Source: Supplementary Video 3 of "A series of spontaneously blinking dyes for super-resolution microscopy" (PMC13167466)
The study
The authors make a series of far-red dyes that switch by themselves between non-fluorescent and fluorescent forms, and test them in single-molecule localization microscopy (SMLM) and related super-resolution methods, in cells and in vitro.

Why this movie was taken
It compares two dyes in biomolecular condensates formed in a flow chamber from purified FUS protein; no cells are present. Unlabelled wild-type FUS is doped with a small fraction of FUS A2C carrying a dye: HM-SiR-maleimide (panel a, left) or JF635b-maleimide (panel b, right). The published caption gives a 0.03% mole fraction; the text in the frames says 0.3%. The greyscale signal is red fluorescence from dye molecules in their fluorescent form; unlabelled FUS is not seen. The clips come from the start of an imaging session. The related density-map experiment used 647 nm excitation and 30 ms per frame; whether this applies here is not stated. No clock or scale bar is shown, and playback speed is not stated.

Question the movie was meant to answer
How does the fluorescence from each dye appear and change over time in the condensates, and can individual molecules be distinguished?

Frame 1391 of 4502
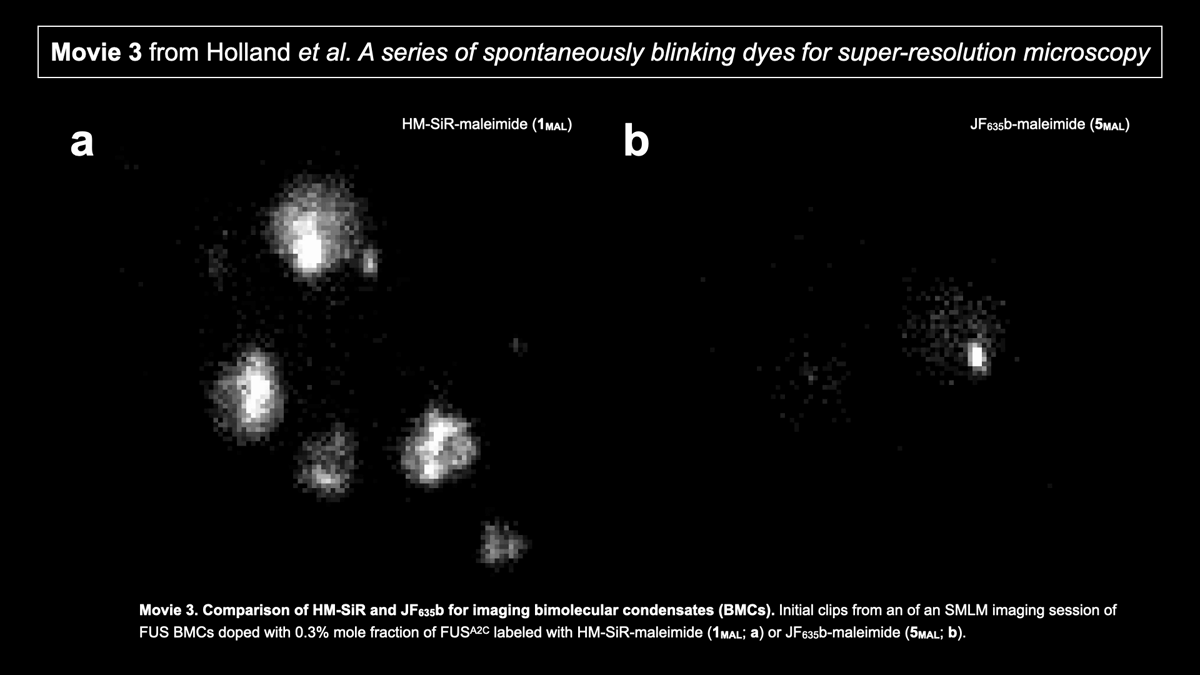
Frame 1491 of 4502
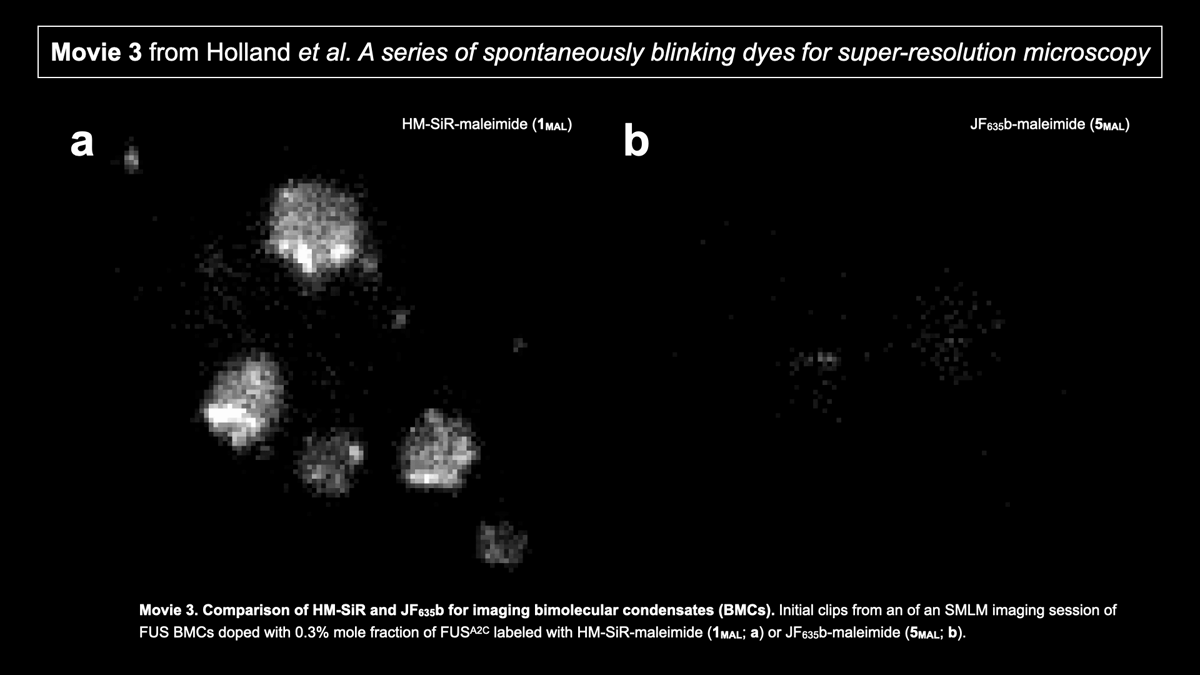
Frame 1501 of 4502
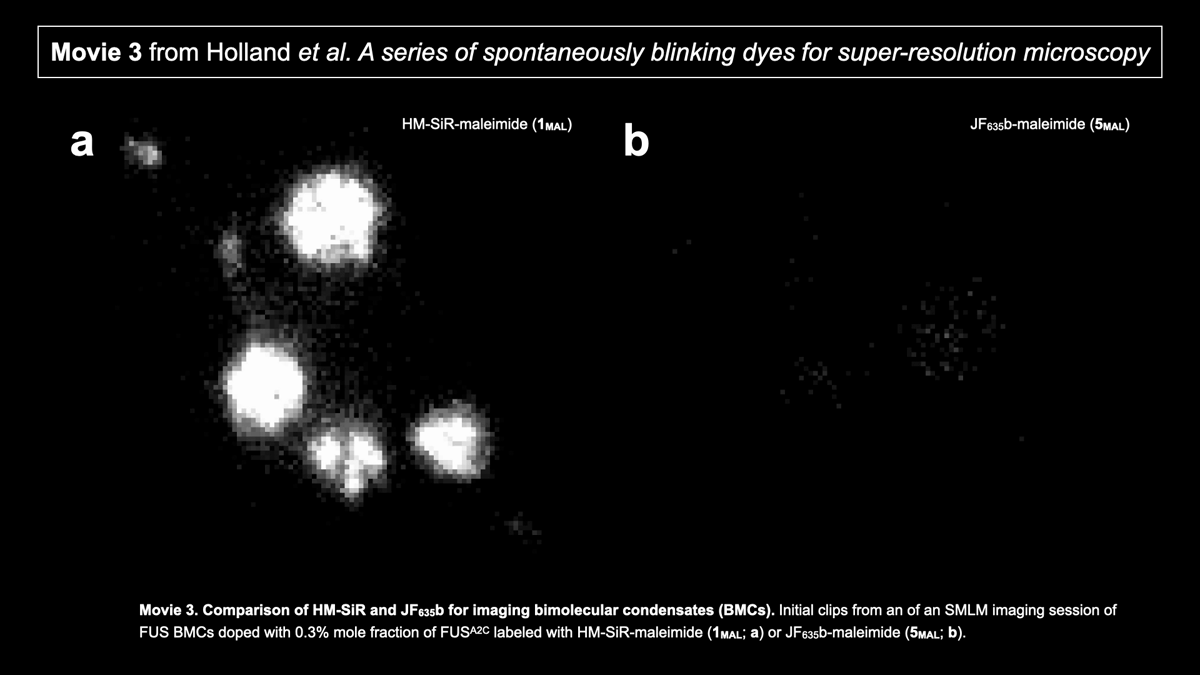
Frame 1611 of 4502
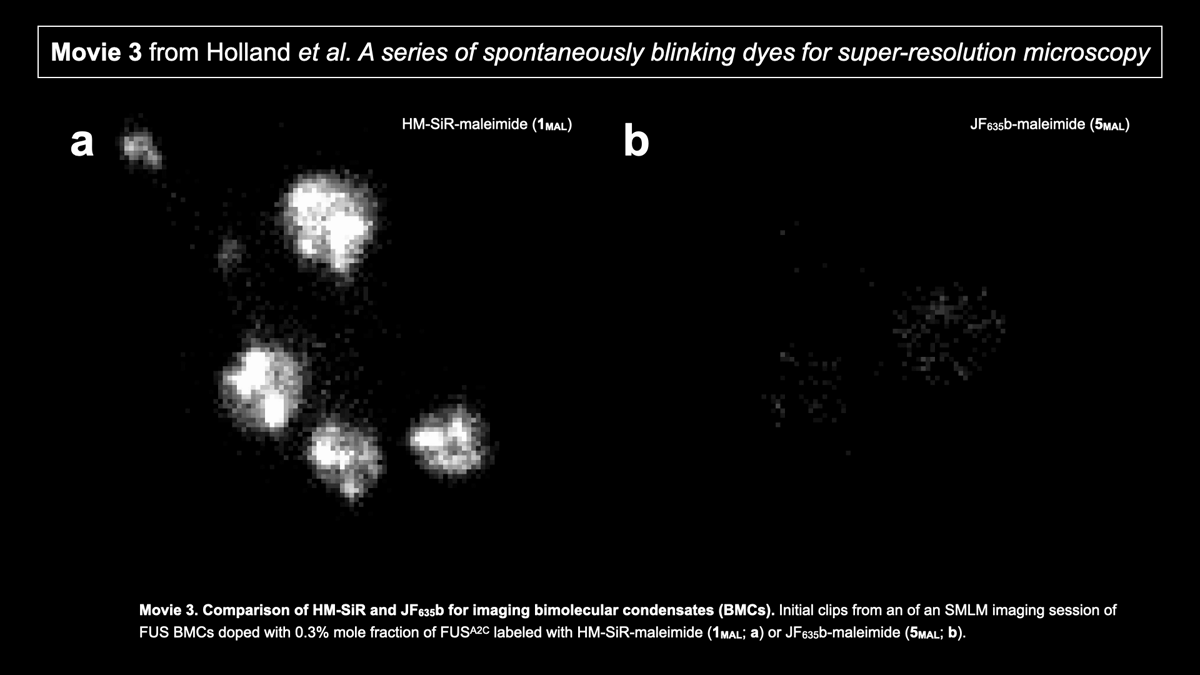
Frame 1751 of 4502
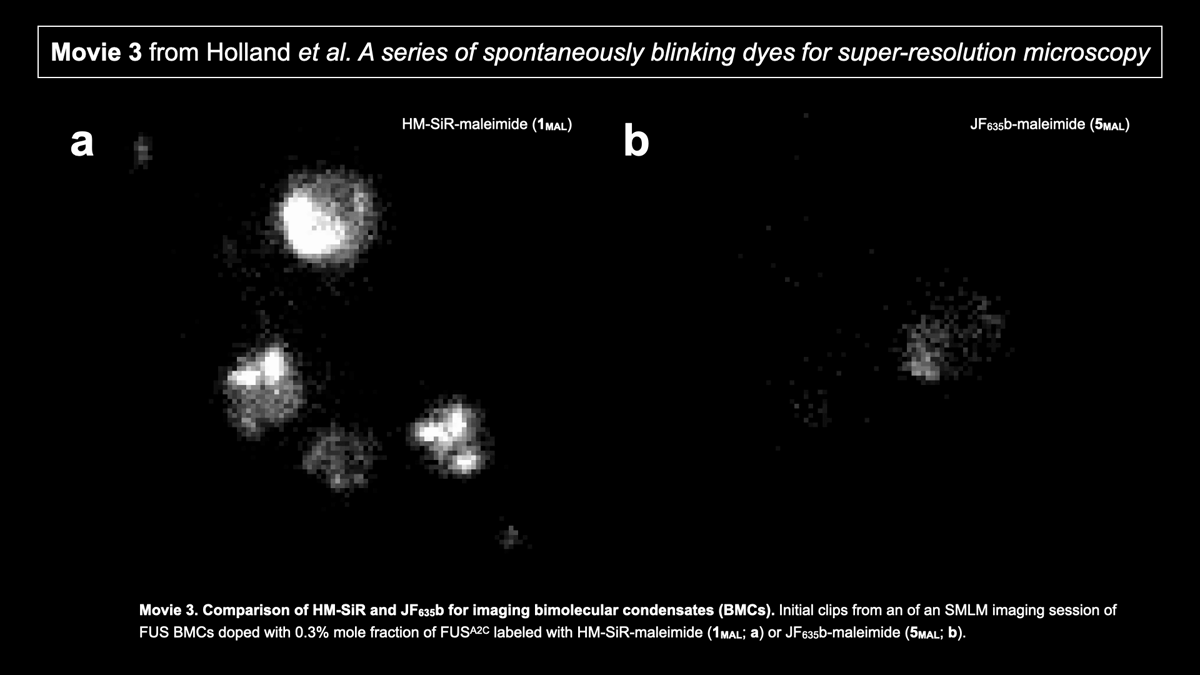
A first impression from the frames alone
HM-SiR emission declines and partly recovers across each jump, as if illumination history sets a reversible dark pool. The top and lower-left droplets are dim and patchy before each jump (1491, 2991), near saturation after it (1501, 3001), and then decline again. The jumps are 1,500 frames apart and come with a lateral shift, so unshown intervals are probable. Permanent bleaching alone gives no recovery. A purely thermal equilibrium would not be expected to run down and reset with illumination, so recovery may reveal a light-driven, slowly reversible dark state in a dye described as spontaneously blinking. Exchange with unbleached FUS is the main rival, and a changed laser power or focus between clips also fits.

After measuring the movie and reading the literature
Droplet glow partly returns at clip joins
In one field of FUS protein droplets carrying the blinking dye HM-SiR, four large droplets fade during each 1,500-frame clip and most start the next clip clearly brighter; the cause was not tested, but fresh labelled protein entering during an unshown pause, together with a shift of the lit or imaged area, is the simplest explanation.

First, what could not be tested. Whether HM-SiR has a reversible dark state, or labelled protein exchanges, needs timestamps, laser settings and an immobilised sample. None is available, so the mechanism below is inference from one field and two joins.

The observation holds. Four large droplets fade within each clip and rise at both joins: 8 of 8 droplet-joins go up, and 7 of 8 do so 2.3-5.0 times more than any ordinary fluctuation. The exception, the right droplet at the first join, rises only 19%. Recovery is partial and decline resumes. The joins are splices: the sample is displaced abruptly at frames near 1500 and 3000.

The rise does not look like a stronger laser or display change. Fluctuation per unit signal, which tracks light per molecule, does not rise significantly in any of 8 droplet-joins, whereas artificially tripling late frames raises it strongly. More molecules seem to be emitting. That measure cannot distinguish new molecules from a deeper lit layer. Isolated spots outside the droplets are brighter after both joins, which goes against me, but nearly all come from a few small objects and too few remain without them.

Not everything recovers. Three of nine objects fall at the first join, including a lower-right droplet that loses 94% of its signal and never again shows a bright flash, while an upper-left object brightens ninefold. The lit or imaged area probably moved. Restored fractions at the first join run from 9% to 47% in the large droplets. A dye-only dark state should act alike in all of them, though moved illumination could also cause the spread.

The simplest account is ordinary exchange: bleached FUS is replaced by unbleached FUS during an unshown pause, with realignment on top (about 0.5). The sample is a sealed chamber with a dilute phase, and such exchange is well described in other condensates. HMSiR on microtubules, where exchange is slow, recovered little in darkness. Support from spatial pattern is mixed: the rim brightens relatively in 6 of 8 droplet-joins, partly a saturation effect, and the opposite happens in the right droplet both times. Small droplets did not refill faster.

The paper does not report this recovery; both figures showing the condensates contain only JF635b maps. It lists a 13-second mean off-time for HM-SiR, close to the fading time if frames were 30 ms, so a dark-state contribution stays open. No other movie has such a join. The light-driven dark pool is not supported and not excluded; interest is low.

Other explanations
1) Changed illumination area, angle or imaging depth (about 0.28 as main cause; very likely contributes at join 1). For: abrupt shift; the brightest 5x5 patch in the lower-right droplet goes from a median of 2143-2789 to never above 639 in later decoded frames; the join 1 change runs roughly left to right (x9, 2.9, 2.5, 1.6, 2.8, 1.2, 0.06). A deeper lit layer would add emitters without raising variance/mean, and my control cannot detect that. Against: join 2 lacks this gradient, outlines are stable, and both joins are followed by similar declines.
2) Light-driven, slowly reversible HM-SiR dark pool, the first reader's idea (about 0.15). For: fits decline and reset and more emitters; the paper's HM-SiR mean off-time of 13+/-4 s on HaloTag (Extended Data Fig. 4n) is close to the within-clip decline if frames were 30 ms (340-620 frames = 10-19 s, timing not stated). Against: restored fraction at join 1 ranges 0.09-0.47 across four droplets and is negative in the lower-right one, although rival 1 could also cause that spread; little dark recovery in PMC8609524. Blinking off-times are thermal dark times, not evidence of a light-driven pool.
3) Whole-field laser, gain or display change (about 0.07). Against: some objects rise while others fall, and the variance/mean control. For: isolated spots are brighter after both joins (median 640->1097 and 388->2621). Excluding five known small objects leaves 4 spots after join 1 (median 503->396) and none after join 2, so this is driven by those objects and cannot be settled.
4) Random blinking bursts: rejected for 7 of 8 droplet-joins; right at join 1 alone is not distinguishable.

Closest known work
Nearest: PMC8609524 (opened at passages): HMSiR-tubulin, prolonged light alternated with dark, little recovery, attributed to slow exchange. Same dye family and light/dark question; differs in target and result. Its Fig. S8 was not viewed.
PMC11145189 (opened at passages): single-molecule FRAP in polySUMO/polySIM condensates; new molecules appear at the edge within hundreds of ms, while bulk exchange is slow. Same proposed process, different protein and dye.
PMC13645380 (opened at passages): theory and FRAP of condensate exchange, including size dependence; no HM-SiR.
PMC6783549 (opened at passages): light-induced protonation of a different silicon rhodamine, reversing over days.
PMC12047979 and PMC4660210, opened: the returned passages held no relevant recovery data. PMC8580480: abstract only.
Left as new: only that HM-SiR emission in FUS droplets partly recovers between clips in this one field, mechanism unknown.

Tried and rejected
Phase correlation locked to the blocky pixel grid and was replaced by smoothed correlation and centroids. Fixed regions were replaced by shift-aligned ones. Rim-first refilling: rim/centre rises in 6 of 8 droplet-joins, falls in 2 of 8 (right, both joins), with centre saturation a confounder, so it is mixed rather than supportive. Smaller droplets refilling faster: not seen. Isolated spots as a gain test: all-spot medians rise at both joins, against my reading; too few spots remain once known small objects are excluded. Panel b as control: rejected, no sign of a pause. Decay constants as a laser-power test: compromised by saturation.

